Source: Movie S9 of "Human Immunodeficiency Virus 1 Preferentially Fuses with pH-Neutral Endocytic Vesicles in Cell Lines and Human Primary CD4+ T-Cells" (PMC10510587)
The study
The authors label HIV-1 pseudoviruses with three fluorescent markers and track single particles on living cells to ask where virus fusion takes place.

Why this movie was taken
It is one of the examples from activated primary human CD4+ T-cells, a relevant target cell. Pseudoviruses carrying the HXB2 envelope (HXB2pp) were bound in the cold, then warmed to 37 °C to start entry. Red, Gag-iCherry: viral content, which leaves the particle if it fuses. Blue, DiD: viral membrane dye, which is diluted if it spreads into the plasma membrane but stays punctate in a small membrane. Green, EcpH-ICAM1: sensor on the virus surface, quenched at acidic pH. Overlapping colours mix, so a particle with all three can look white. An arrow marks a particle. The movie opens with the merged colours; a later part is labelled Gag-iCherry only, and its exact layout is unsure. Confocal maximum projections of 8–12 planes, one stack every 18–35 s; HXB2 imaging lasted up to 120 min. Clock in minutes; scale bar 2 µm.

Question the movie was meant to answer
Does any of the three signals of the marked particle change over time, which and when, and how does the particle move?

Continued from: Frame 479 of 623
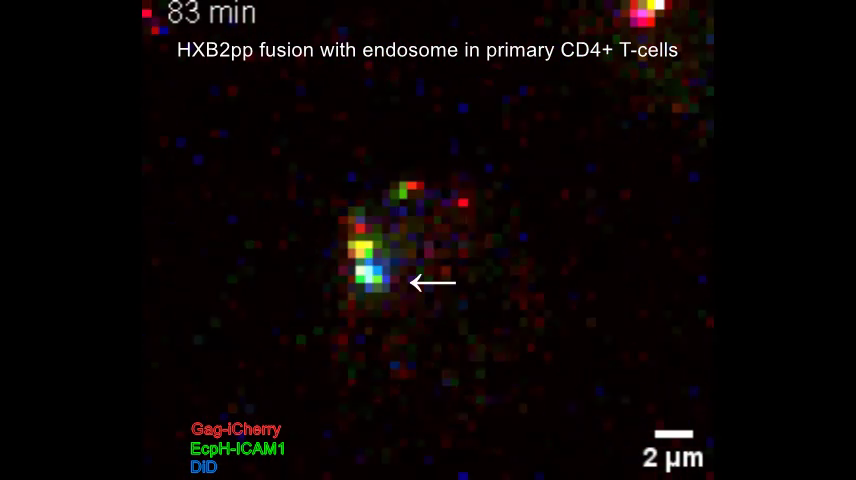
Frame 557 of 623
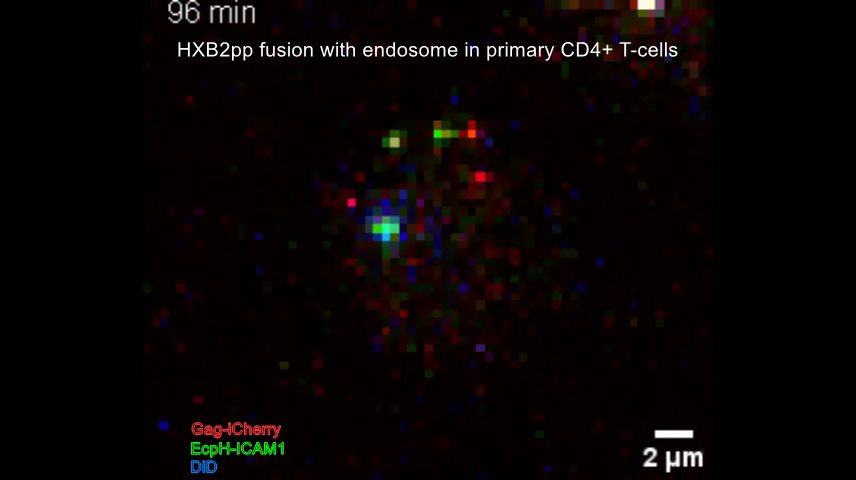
The marked virus has probably lost its content for good. A Gag-iCherry spot still overlaps its core at 83–84 min, while the DiD-poor virion and smaller content spots crowd against it. From 85 to 88 min the core is content-poor although that virion remains within about 2 µm until at least 87 min. Gag-iCherry overlaps once more at about 89 min, mainly on the side where a content-bearing particle lies, then stays near background to 96 min. The drop near 78 min is the likeliest release, with neighbours adding the later signal; release near 84 min remains possible. Outer virions keep Gag-iCherry, though it flickers, so general bleaching is a poor explanation.

DiD and EcpH-ICAM1 fade together repeatedly between 87 and 94 min, then return as a compact spot by 95 min, while the outer virions stay visible. The virus is probably moving in depth near the limit of the imaged planes; lasting quenching or loss of dye into the plasma membrane would not reverse. Fusion with a small, near-neutral endosome fits. However, content leaking through a spontaneous membrane defect would leave the same two markers, and is known for HXB2 particles carrying this sensor (PMC4749635).

The virus and the outer virions move 2–3 µm in the same direction, probably with the cell. It now lies inward of them in projection, consistent with an internal position but not proof of one.

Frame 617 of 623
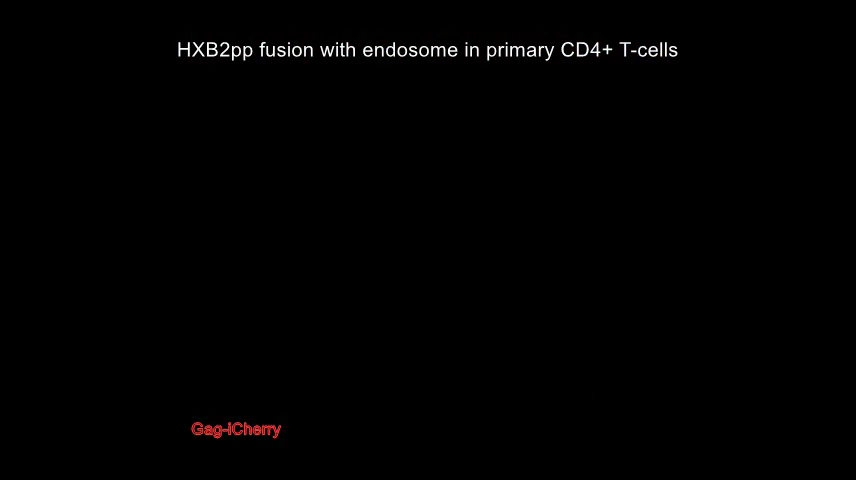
The marked virus remains without most of its content nearly 30 min after the drop near 78 min. Gag-iCherry stays near background in its core from 96 to 107 min, apart from a partial, single-stack rise at 105 min, when a small Gag-iCherry-bearing spot lies close by. DiD and EcpH-ICAM1 weaken together several times between 97 and 101 min and recover to a bright, compact spot at 101–105 min without Gag-iCherry following. The loss is therefore selective. Nearby Gag-iCherry spots and a content-bearing particle on an adjacent cell make general bleaching unlikely.

Retained DiD argues against fusion at the plasma membrane, and bright EcpH-ICAM1 against an acidic or lysosomal compartment. Fusion with a small, near-neutral endosome fits; so would a membrane defect that emptied the virus without fusion, and uptake itself was never directly seen.

The virus moves almost 2 µm away from the outer virions by 100 min, then back, as a tethered or slowly transported endosome could. Three outer EcpH-ICAM1-bearing virions vanish together between successive stacks just before 101 min, which points to a shift out of the imaged planes rather than separate fusion or detachment. The marked virus dims again in the last minute, in both remaining markers. Imaging then ends at 107 min, so the blank last view is not signal loss.

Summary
HIV-1 enters when Env binds CD4 and a coreceptor (CXCR4 for HXB2) and gp41 merges the viral and cell membranes, letting viral content out. In this movie, HXB2 pseudoviruses on a T cell were warmed at 0 min. The marked virus began with Gag-iCherry, EcpH-ICAM1 and concentrated DiD. Until 76 min its Gag-iCherry dipped repeatedly but recovered, so content had not been released. It then fell in two steps and by 77.9 min stood at about a quarter of its usual level. A partial signal returned at 82–84 min and briefly at 89 min, while content-bearing virions lay against it; otherwise the loss lasted to the end at 107 min. DiD stayed punctate, and EcpH-ICAM1 recovered whenever the two faded together. This pattern fits fusion with a small, near-neutral endosome, which would retain the dye and leave the sensor facing its lumen. The virus wandered by 1–3 µm along the cell's edge, then lay inward of neighbouring virions in projection. Cell reshaping, surface flow and independent transport probably all contributed.

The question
Gag-iCherry is the only signal lost lastingly and selectively: most likely at about 78 min, possibly near 84 min if the signal returning at 82–84 min was the virus's own. Frames 1, 53, 155 and 323 show content retained; the intervals ending at frames 479, 557 and 617 show the loss. EcpH-ICAM1 showed no lasting quenching. DiD declined gradually to about half over the movie, beginning long before the content loss, as bleaching would do, but stayed compact. The virus shifted about 0.4 µm between stacks, with net drifts of 1–3 µm over minutes, with or against other virions, and ended 5–6 µm from its start in the image. The movie answers the question partly. Content loss is fairly clear, but its timing is blurred by neighbours, identity relies partly on continuity, and uptake was never seen. One alternative stays open: HXB2 particles carrying this sensor can lose content through spontaneous membrane defects at the cell surface (PMC4749635), which would look the same here. Frame 617 is the blank end of the movie and adds no data.

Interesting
First, content loss came more than 75 min after warming, during which the virus showed no strong acidification. Slow uptake, or slow Env activation inside a near-neutral endosome, could explain this, and so could spontaneous leakage; I am moderately sure of the delay, not its cause. In primary CD4+ T cells, HXB2 escapes a surface-acting fusion inhibitor modestly earlier than it escapes cooling, which suggests uptake before fusion (PMC3297528). Seeing whether such late losses disappear with a CXCR4 blocker would separate fusion from leakage.

Second, virions moved unequally and repeatedly gathered on one side as the T cell appeared to shift at 24–26 min. Surface flow toward a uropod could collect bound virus; my confidence is low. A membrane marker, a uropod marker and actin or myosin inhibitors would test it.

Third, some virions kept Gag-iCherry with little EcpH-ICAM1, notably near the far pole from about 40 min. They could be unfused virus in acidic endosomes, since this sensor is nearly fully quenched by pH 6.3 (PMC4749635), or poorly sensor-labelled particles; I cannot distinguish these. Neutralising endosomes with bafilomycin or ammonium chloride should restore the sensor only if acid quenched it.

